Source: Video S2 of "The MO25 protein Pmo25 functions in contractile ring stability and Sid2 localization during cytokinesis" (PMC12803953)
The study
The authors use mutants of pmo25 in the rod-shaped yeast Schizosaccharomyces pombe, with live fluorescence imaging, genetics and binding assays, to ask what Pmo25 does during cell division.

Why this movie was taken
It is the reference strain for a comparison with a pmo25-2 bgs1-191 double mutant filmed the same way. The cells carry bgs1-191 (cps1-191), a mutation in a (1,3)β-glucan synthase that helps build the septum. The "WT" printed in the frames most likely means normal pmo25, not a fully wild-type cell. Cells were grown at 25°C, shifted to 36°C for 2 h, then imaged at about 36°C. Only Rlc1-mCherry is shown (greyscale, single panel): the myosin-II regulatory light chain, marking the contractile ring; a ring seen from the side looks like a bar across the cell. Each frame is a maximum projection of 9 slices 0.75 µm apart, one every 2 min; the printed clock runs from 0 to 86 min. Scale bar 5 µm.

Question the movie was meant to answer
What happens over time to the contractile rings of bgs1-191 cells with normal pmo25 at 36°C, in their shape, length and integrity?

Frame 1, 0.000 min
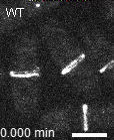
Each of these fission yeast cells has built an actomyosin ring around its middle, and Rlc1-mCherry reports the myosin-II in it. Normally, cortical nodes carrying myosin-II and the formin Cdc12 condense into a ring of actin filaments, which matures and then constricts. Bgs1, a plasma-membrane synthase, lays down the primary septum's linear β-glucan behind the ring. Against high turgor, this wall growth supplies much of the force for ingression and helps anchor the ring. With bgs1-191 at 36°C, septum synthesis should be crippled, and in earlier work such cells arrested with persistent, barely constricting rings. The movie therefore asks whether rings with normal Pmo25 stay intact while stalled.

After 2 h at 36°C, three complete rings and one cut off by the field edge are assembled. The three span about 3.7–4.1 µm, near full cell width, so little or no constriction has occurred. They are compact but not uniform: the central ring resolves into two strands that separate toward one end, and the leftmost carries a faint second strand beside its main bar. This could be a tilted ring's near and far sides, or myosin bundles incompletely merged or peeling away. A single frame cannot distinguish stalled rings from ones newly formed.

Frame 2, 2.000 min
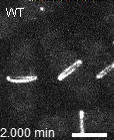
The rings hold their circumference while the myosin within them rearranges. In the leftmost cell, the faint strand that looped away from one end of the ring at 0 min is now largely gone. A second strand lies close beside the main bundle and meets it at both ends. Most likely, a lagging myosin-actin strand was drawn into the ring, as happens when myosin-II pulls on filaments linking loose material to the main bundle. Loss of the strand's myosin, or a slight change in focus or tilt, could look similar.

The central ring now shows two strands along most of its length, joined at both ends, which favours the near and far sides of a tilted, closed hoop over a bundle peeling away. The leftmost and central rings still span about 4 µm; their shared displacement is drift. Two minutes is too short to call them stalled, since normal constriction would shorten a ring's diameter only slightly in that time.

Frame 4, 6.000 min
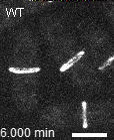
The rings are holding their diameter: the leftmost and central rings still span about as much of their cells as at 2 min. In wild-type cells, constriction typically removes about 0.1 µm of diameter per minute at 25°C, and faster when warmer, so 4 min of it should begin to show. These rings are therefore probably not constricting, though normal pre-constriction maturation could look the same this early.

Within that fixed circumference, the two strands of the leftmost ring now lie closer together, and myosin looks denser at one end of the central ring. This may be bundles compacting under myosin tension, but a slight tilt during the field's shift could also explain it. The lower ring, now visible end to end, is a thin bar with brighter ends, as expected of a compact hoop seen edge-on. In the ring cut by the field edge, a myosin-rich patch at 4 min is gone by 6 min, leaving a dimmer strand; with focus uncertain, this is not evidence of breakage.

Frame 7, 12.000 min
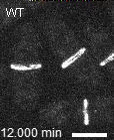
The rings remain stalled at nearly full circumference while their myosin becomes less evenly distributed. Over these 6 min a wild-type ring would typically lose about 0.6 µm of diameter, or more at 36°C. The leftmost, central and lower rings each shorten by 0.1 µm at most, within measurement error, which strengthens the case for arrest, although late maturation is not yet excluded.

The leftmost ring stays fairly even to 10 min, but by 12 min its fainter strand has a notch beside an unbroken main strand. The lower ring shows a small side bulge at 10 min, then a dim, slightly offset waist between two denser stretches. In earlier work, myosin clusters circulated around fission yeast rings at micrometres per minute, also in cps1-191 cells, where wall growth is blocked (PMC4932180). Such clusters, passing between frames 2 min apart, could make a stretch look thin or dense without any ingression. Local pulling on loosely anchored bundles, uneven myosin exchange or a slight tilt could contribute. No ring has clearly broken: the waist retains signal, and the central ring's two strands still join at both ends.

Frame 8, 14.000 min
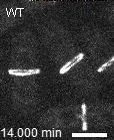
The rings stay closed and stalled while their myosin keeps redistributing. In the leftmost ring, the notch seen at 12 min has filled: the fainter strand again runs beside the main one and meets it at both ends, outlining a slightly tilted hoop. That gap was therefore a transient thinning rather than the start of a break, probably refilled by myosin-II exchanging with the cytoplasm or sliding along actin, although a small change in tilt could contribute.

The lower ring goes the other way. Its dim waist has lengthened to roughly 1 µm between two dense stretches, with faint myosin signal spreading to the side where it bulged at 10 min. A strand may be loosening and bowing out of the ring plane as myosin clusters on either side, but weak signal still bridges the waist, so breakage is not shown. None of the three complete rings has shortened measurably, so local rearrangement is still not producing ingression.

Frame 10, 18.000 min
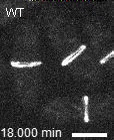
The lower ring appears to lose a little loosened myosin while its main hoop stays closed and unconstricted. The material that bowed out beside its waist at 14 min lies as weak patches close to the bar at 16 min. By 18 min two or three faint flecks sit about 0.7–1.5 µm away in the cell, leaving a thin, continuous strand between two dense ends. Probably a poorly held actomyosin strand came off instead of being drawn back in, though flecks cannot be followed between frames 2 min apart and cytoplasmic myosin clusters could look similar. Part of the dumbbell shape is expected of an edge-on hoop, whose signal stacks up at the ends.

The leftmost ring's fainter strand is again uneven and dims toward the middle, while its main strand stays unbroken and bows slightly. The central ring keeps two strands joined at both ends. Over 18 min, normal constriction could remove nearly 2 µm of diameter, yet these rings have barely shortened, which makes ordinary maturation a weaker explanation than arrest.

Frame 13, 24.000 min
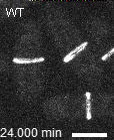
The rings are still stalled at full diameter, and the lower ring recovers its thin waist as its loose material disappears. Two flecks lie about 0.8 and 1.4 µm from that ring at 20 min, fade by 22 min and are gone by 24 min, so the detached material probably disassembled or dispersed. Meanwhile the waist, thin to 20 min, fills to a beaded band linking the two dense ends by 24 min, and so was not progressing to a break. Myosin-II exchanging from the cytoplasm or circulating in from the ends could refill it, though a small tilt that separates the hoop's near and far sides would also broaden it.

In the leftmost ring the fainter strand is still patchy at 22 min, but by 24 min it has closed up against the main one into a compact, gently bowed band. The central ring keeps both strands, denser at one end and more uneven along the rest.

None of the three has measurably shortened in 24 min, when a wild-type ring could have lost over 2 µm. Arrest is now much likelier than slow maturation, as expected if crippled Bgs1 blocks septum ingression while the rings stay intact.

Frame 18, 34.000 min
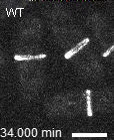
The rings are still arrested, and their myosin keeps redistributing without producing ingression. The central and lower rings keep their diameters; the lower spans about 3.6–3.7 µm throughout, so it is not constricting. The leftmost ring has if anything lengthened, from about 4.2 µm in the first minutes to 4.4 µm. That may reflect the cell widening at the division site while the ring fails to resist, but a small change in tilt or focus is close to enough to explain it.

The leftmost ring's closing-up at 24 min did not last. Its strands separate again by 32 min, and by 34 min myosin is dense in the half nearer one end, while the other half is a thinner, beaded band, dimmest between mid-cell and the opposite end but still bridged. Probably myosin-II clusters have shifted along the ring, although tilt could contribute; this ring has refilled similar gaps before. The lower ring keeps its repaired waist as a continuous beaded bar, with weak haze beside it at 28–32 min. The central ring keeps two strands joined at a persistently dense end. A faint fleck beside the edge-cut ring at 30 min is gone by 32 min, too brief to indicate lasting shedding.

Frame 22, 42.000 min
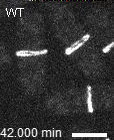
The rings remain arrested, and the leftmost ring has again repaired its weak half. No complete ring has shortened measurably since 34 min. The leftmost ring's thin, beaded half fills unevenly: two strands are visible by 36–38 min, a narrow weak stretch remains at 40 min, and by 42 min a more even, gently bowed band runs from end to end. Myosin-II probably spread along the actin or was replenished from the cytoplasm, although a change in tilt could also reveal both strands.

The lower ring becomes more lopsided. Its myosin is concentrated at one end at 38 min, then extends along more than half the bar by 42 min, leaving the opposite end thinner and dimmer. An evenly loaded hoop seen edge-on should have two similarly bright ends, so this favours genuinely unequal myosin, with focus a possible contributor. The central ring still has two strands joined at both ends. Myosin therefore stays mobile within intact rings, but its rearrangement is not driving ingression.

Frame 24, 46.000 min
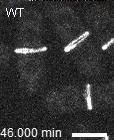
The rings remain arrested but closed, and the central ring now gives the clearest view of an intact hoop. Its weaker strand, patchy at 42 min, fills by 44 min, and by 46 min two continuous strands enclose a narrow gap and join at both ends. The other strand keeps dense myosin near one end but thins toward the far end. Probably myosin-II is redistributing along actin or exchanging with the cytoplasm, although a slight tilt could also open the gap.

The leftmost ring's even band was short-lived: by 46 min myosin is again dense in one half, leaving a thin, bridged neck before the opposite end. The lower ring stays lopsided, with faint myosin beside its weaker half, perhaps a strand loosening as at 10–14 min. It is at most 0.2 µm shorter, near measurement error, while the other two have not shortened. The rings thus retain their integrity without sustained constriction, consistent with septum growth being limiting.

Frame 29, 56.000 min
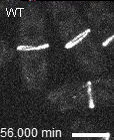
The rings remain closed and arrested, and the lower ring again seems to lose small amounts of myosin. Neither the leftmost nor the central ring has shortened measurably, and the lower ring spans slightly more than at 46 min, so the small shortening I noted then was not the start of constriction.

The leftmost ring's thin neck refills by 48 min. From 50 to 54 min two strands bound a narrow gap in the opposite half, and by 56 min weak signal partly fills it. Myosin-II is probably circulating along actin or exchanging, though tilt could contribute.

The faint bulge beside the lower ring at 46 min is replaced at 48 min by a weak patch about 1 µm away. Distinct flecks then lie about 2 µm away in the cytoplasm at 52–56 min. This order, like that at 14–22 min, suggests shed actomyosin, but frames 2 min apart cannot link one fleck to the next. The ring's weaker half becomes beaded, and by 56 min a dim but bridged waist separates two brighter ends, with weak signal beside the weaker end. Breakage is not shown.

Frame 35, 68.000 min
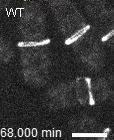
The lower ring extends a loose myosin strand along the cortex while its main hoop stays closed and unconstricted. The weak signal beside its weaker end at 56 min becomes a short spur by 58 min. By 62 min it reaches about 1.5 µm along the cell side, and by 64–66 min it bends into the cell. At 68 min a faint, patchy loop runs roughly parallel to the ring, with a separate weak patch near the opposite side.

Probably some actomyosin is peeling away because the ring is poorly anchored to growing septum, though new cortical myosin joining the ring could look similar. The cytoplasmic fleck, sharp at 58 min, fades by 62 min without visibly joining the strand. The main bar's waist, thin at 58–60 min, fills by 62 min, then thins again at 66–68 min, when the loop is most extended, but stays bridged.

The leftmost and central rings keep their diameters and joined ends. Round zones that exclude cytoplasmic Rlc1 lie on both sides of each, probably the daughter nuclei. These rings therefore stall after nuclear division, as in the known binucleate cps1-191 arrest (PMC5066963).

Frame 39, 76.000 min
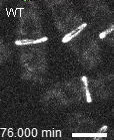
The lower ring clears its loose strand without breaking or constricting. The loop seen at 68 min is already weak at 70 min, reduced to small flecks by 72 min, and gone by 76 min. It mostly fades where it lay, and no strand is clearly seen folding back, so the peeled actomyosin probably disassembled, at least in part. The main ring's waist, at its thinnest to 70 min but still bridged, fills markedly by 72–76 min, so some myosin may have been recaptured, although exchange with the cytoplasm or circulation within the ring could also supply it. By 76 min one half is denser and only a slight neck remains. The loss of compactness I noted at 68 min was therefore temporary.

The leftmost and central rings concentrate myosin toward one end, while two joined strands enclose a gap elsewhere. In the edge-cut ring, myosin gathers into a clump at the visible end beside a dimmer strand. The three complete rings keep their diameters, so arrest now spans 76 min, consistent with crippled Bgs1 limiting ingression while the rings maintain themselves.

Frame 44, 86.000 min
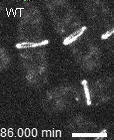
The rings end the movie as they began, closed and close to full diameter, with myosin still moving within them. The lower ring becomes a nearly even bar by 86 min, probably by myosin-II exchanging with the cytoplasm or circulating along actin. A compact fleck about 1.5 µm away in its cytoplasm is sharp at 80 min, weaker at 82–84 min and sharp again at 86 min. It could be shed myosin, but no release is visible.

The leftmost ring evens out, and its two strands again enclose a gap. The central ring's main strand strengthens while the other becomes beaded. It shortens by 0.1–0.2 µm, plus a little more at 86 min alone, when the field shifts, too little to call constriction. In the edge-cut ring, the myosin clump spreads into a band. Cytoplasmic signal is now patchy and clearly above its starting level in all three cells, perhaps from accumulating Rlc1-mCherry or autofluorescence.

In wild type, 86 min is ample time to finish constriction. These rings are therefore arrested but self-maintaining, consistent with crippled Bgs1 limiting ingression. Whether this integrity needs Pmo25 requires the double-mutant comparison.

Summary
Fission yeast divides by coupling an actomyosin ring to septum growth: the ring guides septum synthesis and supplies tension, while wall growth drives much of the ingression against turgor and helps anchor the ring. Here bgs1-191 at 36°C should cripple that growth.

Three complete rings, assembled at 0 min, stay closed and near full diameter to 86 min, ample time for wild-type rings to finish constricting. Zones that exclude cytoplasmic Rlc1, probably daughter nuclei, flank at least the leftmost and central rings, so these stall after nuclear division. Myosin-II keeps moving. The lower ring's waist, thin at 12–20 min, refills by 24 min, and it thins and refills again later. The leftmost ring repeatedly loses and regains an even band (34–42 and 46–48 min). The central ring shows a closed two-stranded hoop, clearest at 46 and 56 min. Flecks appear beside the lower ring after it bulges (16–22 and 48–58 min), and from 58 to 68 min it carries a loose strand along the cortex, gone by 76 min while the main ring stays bridged. Ring material therefore appears to be rearranged, partly lost and replenished without productive ingression.

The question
In bgs1-191 cells with normal pmo25, rings stay closed, mostly compact and barely constricted for 86 min. The lower ring spans about 3.6–3.9 µm throughout; the central ring holds about 4.1–4.2 µm, falling to 4.0 µm after 80 min and 3.9 µm in the last frame; the leftmost grows from about 4.1 to 4.6 µm. Shape changes are local and reversible, and no complete break is visible. Frames at 0, 34, 56 and 86 min show the persistence; 14–24 and 58–76 min show shedding and recovery. In other work about a fifth of cps1-191 cells at 36°C had sliding rings (PMC5066963); none clearly slides here.

The movie answers clearly for these three rings, but only partly for the strain: the sample is small, two more rings are cut off by the field edges, and projections can hide narrow gaps. It cannot show Pmo25's role alone. In the companion pmo25-2 bgs1-191 movie, one ring collapses to a spot by about 18 min and another frays and collapses between about 36 and 64 min, which supports a need for Pmo25 in this persistence.

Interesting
1. Thin stretches repeatedly refill, in the lower ring by 24 and 76 min and in the leftmost by 42 min. I am fairly confident of the refilling, but not of its route. Myosin clusters circulate in cps1-191 rings within seconds to minutes (PMC4932180), so some gaps may simply be the spaces between them; exchange and tilt could contribute. Imaging end-on rings every few seconds, with one segment of Rlc1 bleached, would separate these.

2. The lower ring's flecks and loose strand may be actomyosin peeling from weak anchorage, or cortical myosin failing to join. Rlc1 strands attached to disorganized rings have been seen in cps1-191 cells kept in sorbitol (PMC4489101). The main ring is thinnest at 58–60 and 66–70 min, around when the strand is out, which fits material leaving it. I am moderately confident. Faster 3D imaging with actin, Cdc15 and membrane markers would show its origin; altering anchoring proteins would test the cause.

3. The leftmost ring lengthens by about 0.4–0.5 µm, gradually and mostly by about 60 min. The cell may be widening at a weakened wall, with the ring failing to resist. Confidence is low: one ring, with a dim end at 0 min. Cell outlines, 3D circumference and added sorbitol to reduce turgor would test it.

4. Cytoplasmic signal rises by roughly 40–80% above background in all three cells, mostly after 40 min, and becomes patchy. Arrested cells may keep making Rlc1, but autofluorescence or focus could explain it. An untagged strain would tell.

